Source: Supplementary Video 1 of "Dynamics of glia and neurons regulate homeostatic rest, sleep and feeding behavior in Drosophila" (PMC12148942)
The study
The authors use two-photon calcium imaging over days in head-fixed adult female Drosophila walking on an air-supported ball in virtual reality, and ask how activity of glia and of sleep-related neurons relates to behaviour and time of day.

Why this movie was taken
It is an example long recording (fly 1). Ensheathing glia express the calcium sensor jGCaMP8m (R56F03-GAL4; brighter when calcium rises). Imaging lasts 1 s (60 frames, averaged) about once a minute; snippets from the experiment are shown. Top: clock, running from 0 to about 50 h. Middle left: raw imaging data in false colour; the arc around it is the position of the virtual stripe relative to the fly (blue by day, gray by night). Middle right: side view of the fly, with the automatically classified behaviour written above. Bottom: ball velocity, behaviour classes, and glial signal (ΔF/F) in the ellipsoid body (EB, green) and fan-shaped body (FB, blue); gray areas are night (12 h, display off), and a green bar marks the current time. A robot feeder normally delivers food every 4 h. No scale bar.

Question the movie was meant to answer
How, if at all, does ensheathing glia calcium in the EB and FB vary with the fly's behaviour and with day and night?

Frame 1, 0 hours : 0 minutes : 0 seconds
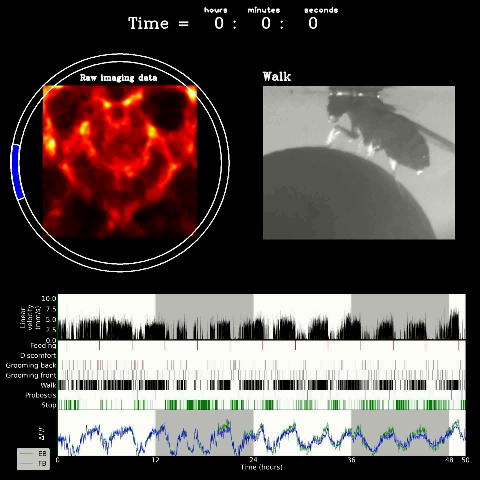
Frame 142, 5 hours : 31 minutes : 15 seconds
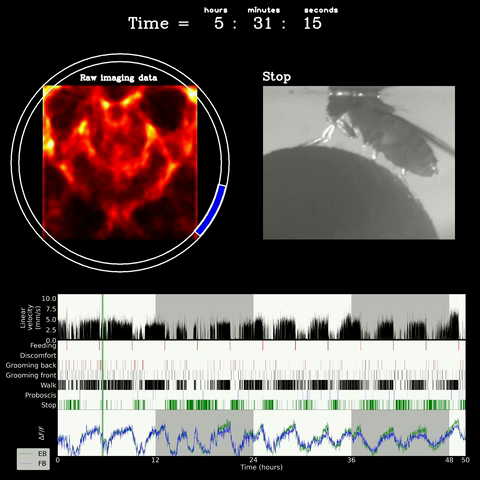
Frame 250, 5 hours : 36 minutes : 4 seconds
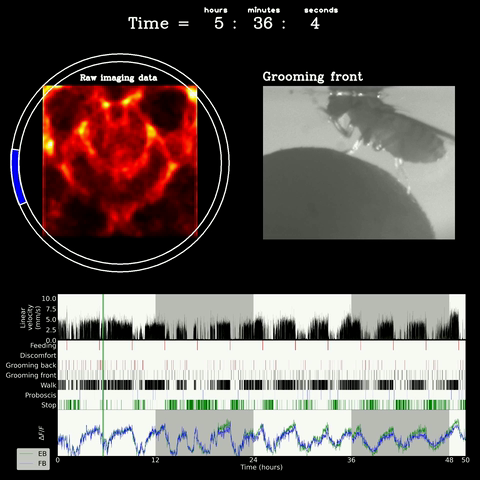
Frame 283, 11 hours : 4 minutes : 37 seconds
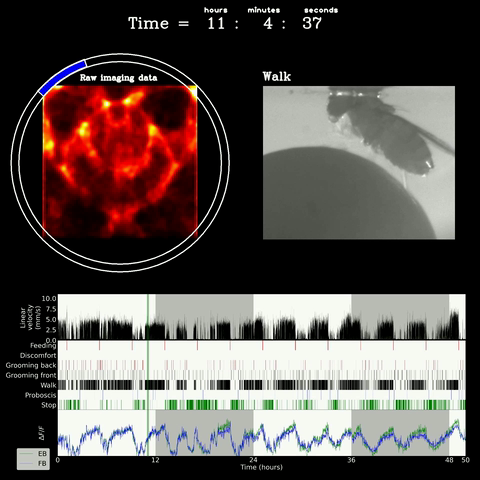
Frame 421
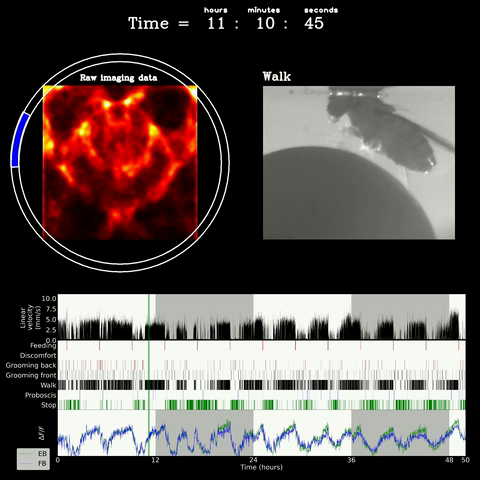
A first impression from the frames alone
Glial calcium cycles are paced at about four hours by the robot feeder, with crests just before or around meals. Seen: crests near 5, 9, 13, 21, 25, 29, 33, 37, 41, 45 and 49 h sit close to feeding ticks, followed by less walking and falling calcium. The cycle near 15-16.5 h falls without a new meal. Established: hunger raises locomotion, and meals can promote rest. Inference: the feeding schedule may impose an ultradian rest-activity rhythm that the glia follow, masking any daily rhythm. A direct satiety or nutrient effect on glia is also possible.

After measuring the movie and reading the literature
Scheduled meals pace rest and glial calcium
In flies fed by a robot every four hours, calcium in brain glia was lower after 55 of 60 meals, mostly because the flies walked less after eating; the source paper already reports this and gives resting, not eating, as the reason.

The first reader saw calcium in ensheathing glia rise and fall about every four hours, with crests just before or around meals. In fly 1 this is right. FB signal falls after 12 of 12 scorable meals, from 0.79 to 0.23 of its range, with a spectral peak at 4.1 h, and walking has the same rhythm. EB agrees. One cycle near 15.5 h falls without a meal, when the fly stops walking.

Across all six flies calcium is lower after 55 of 60 meals in FB and 57 of 60 in EB. The claim must be kept to that: only 37 of 60 meals have the crest close to the meal, in fly 4 just 1 of 10, and the meal-locking is individually clear in three of six flies. Flies 3 and 6 show many further cycles.

Does the feeder pace the rhythm? Two flies lack meals for a while, and in both the 4 h component nearly disappears (fly 2: 0.42 to 0.07 over the whole gap; fly 4: 0.22 to 0.01) and returns afterwards. During these gaps flies keep walking and calcium stays raised. This favours pacing by meals over an internal four-hour clock, in two flies.

Does calcium follow behaviour or food? Falls scale with the change in walking (Spearman 0.59), and integrated walking tracks calcium well in five of six flies. But two results go the other way. A model with walking, velocity, stopping and grooming still leaves a meal-linked fall of about 0.1, a quarter of the total, jointly significant. And falls did not depend on how much the fly walked after the meal. From coarse plotted traces I cannot tell a food effect from incomplete behaviour scoring. The stronger test is the paper's: with the ball blocked after feeding, average calcium rises slightly in 11 trials (Fig. 3e,f), although individual trials vary and two dip at the meal (S18). Meals during enforced wakefulness do not reset the glia (S20a).

The source paper states the meal-paced walking and rest, plots the averaged sawtooth with meal lines (Fig. 2d), shows this very fly (S3b), includes fly 2's gap as a food-deprivation trial (S20b), and feeds flies every 26 or 16 min to unmask slower day-night change (S14, S15). Post-meal sleep itself is known (PMC5119887).

Verdict: real and already reported. Pacing and masking hold; a direct food effect is unproven and, if present, minor. Interest is low.

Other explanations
1) A direct satiety or nutrient effect on EG. As main cause about 4%; as a minor addition about 12%. For: the residual above. Also, in S18 at least two trials (c, k) that began high show a dip just after feeding, before or at ball blocking (by eye). Against: mean calcium stays high during post-meal blocking (Fig. 3e,f; several of the 11 trials started low, which can inflate the mean rise); repeated meals during mechanical sleep deprivation do not reset EG to rest level (S20a); calcium slope during feeding itself is near zero (ED Fig. 5a, N=55, minutes only). The residual may equally be imperfect scoring: 7-min columns, saturated ethogram bars, other behaviours left out. Needed test: non-caloric meals or meals with walking matched; cannot be run here.
2) Meal-independent 4 h oscillator, about 1%: 2 of 2 gaps speak against it.
3) Feeder or imaging artefact, about 2%: meals last 2 min, the fall lasts far longer and follows walking.
4) Masking of a daily rhythm: a supported part of the reader's inference; feeding every 26 min (S14) or 16 min (S15) removes the 4 h sawtooth and leaves slow day-night change, irregular in some flies.

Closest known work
PMC12148942 (source, opened): same glia, same flies, same meal-paced cycles, with manipulations that separate rest from feeding. Left over: only my small behaviour-corrected residual, which the passages and figures I read do not discuss. PMC5119887 (opened): meals bring a 20-40 min rise in sleep in freely feeding flies, larger with bigger meals; same behavioural half, no glial passage returned. PMC5042652 (search abstract only): starvation increases locomotion.

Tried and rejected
A check read the wrong row for walking; corrected in a check. My first report called the meal residual non-significant; that held per fly for FB in a check, but a joint test and a richer model find it significant, so the statement is withdrawn. Walk-to-rest transitions without a meal were too few (1, 0, 2, 0, 0, 1) to compare; their small falls (-0.18, -0.04, -0.12, -0.04) against -0.48 to -0.64 at meals do not favour my reading but follow shorter bouts that were not matched. Falls were alike at all levels of post-meal walking (-0.43, -0.41, -0.45; Spearman -0.07, p 0.62), which also does not favour a purely walking account. Raw image brightness was not used: only nine short snippets.

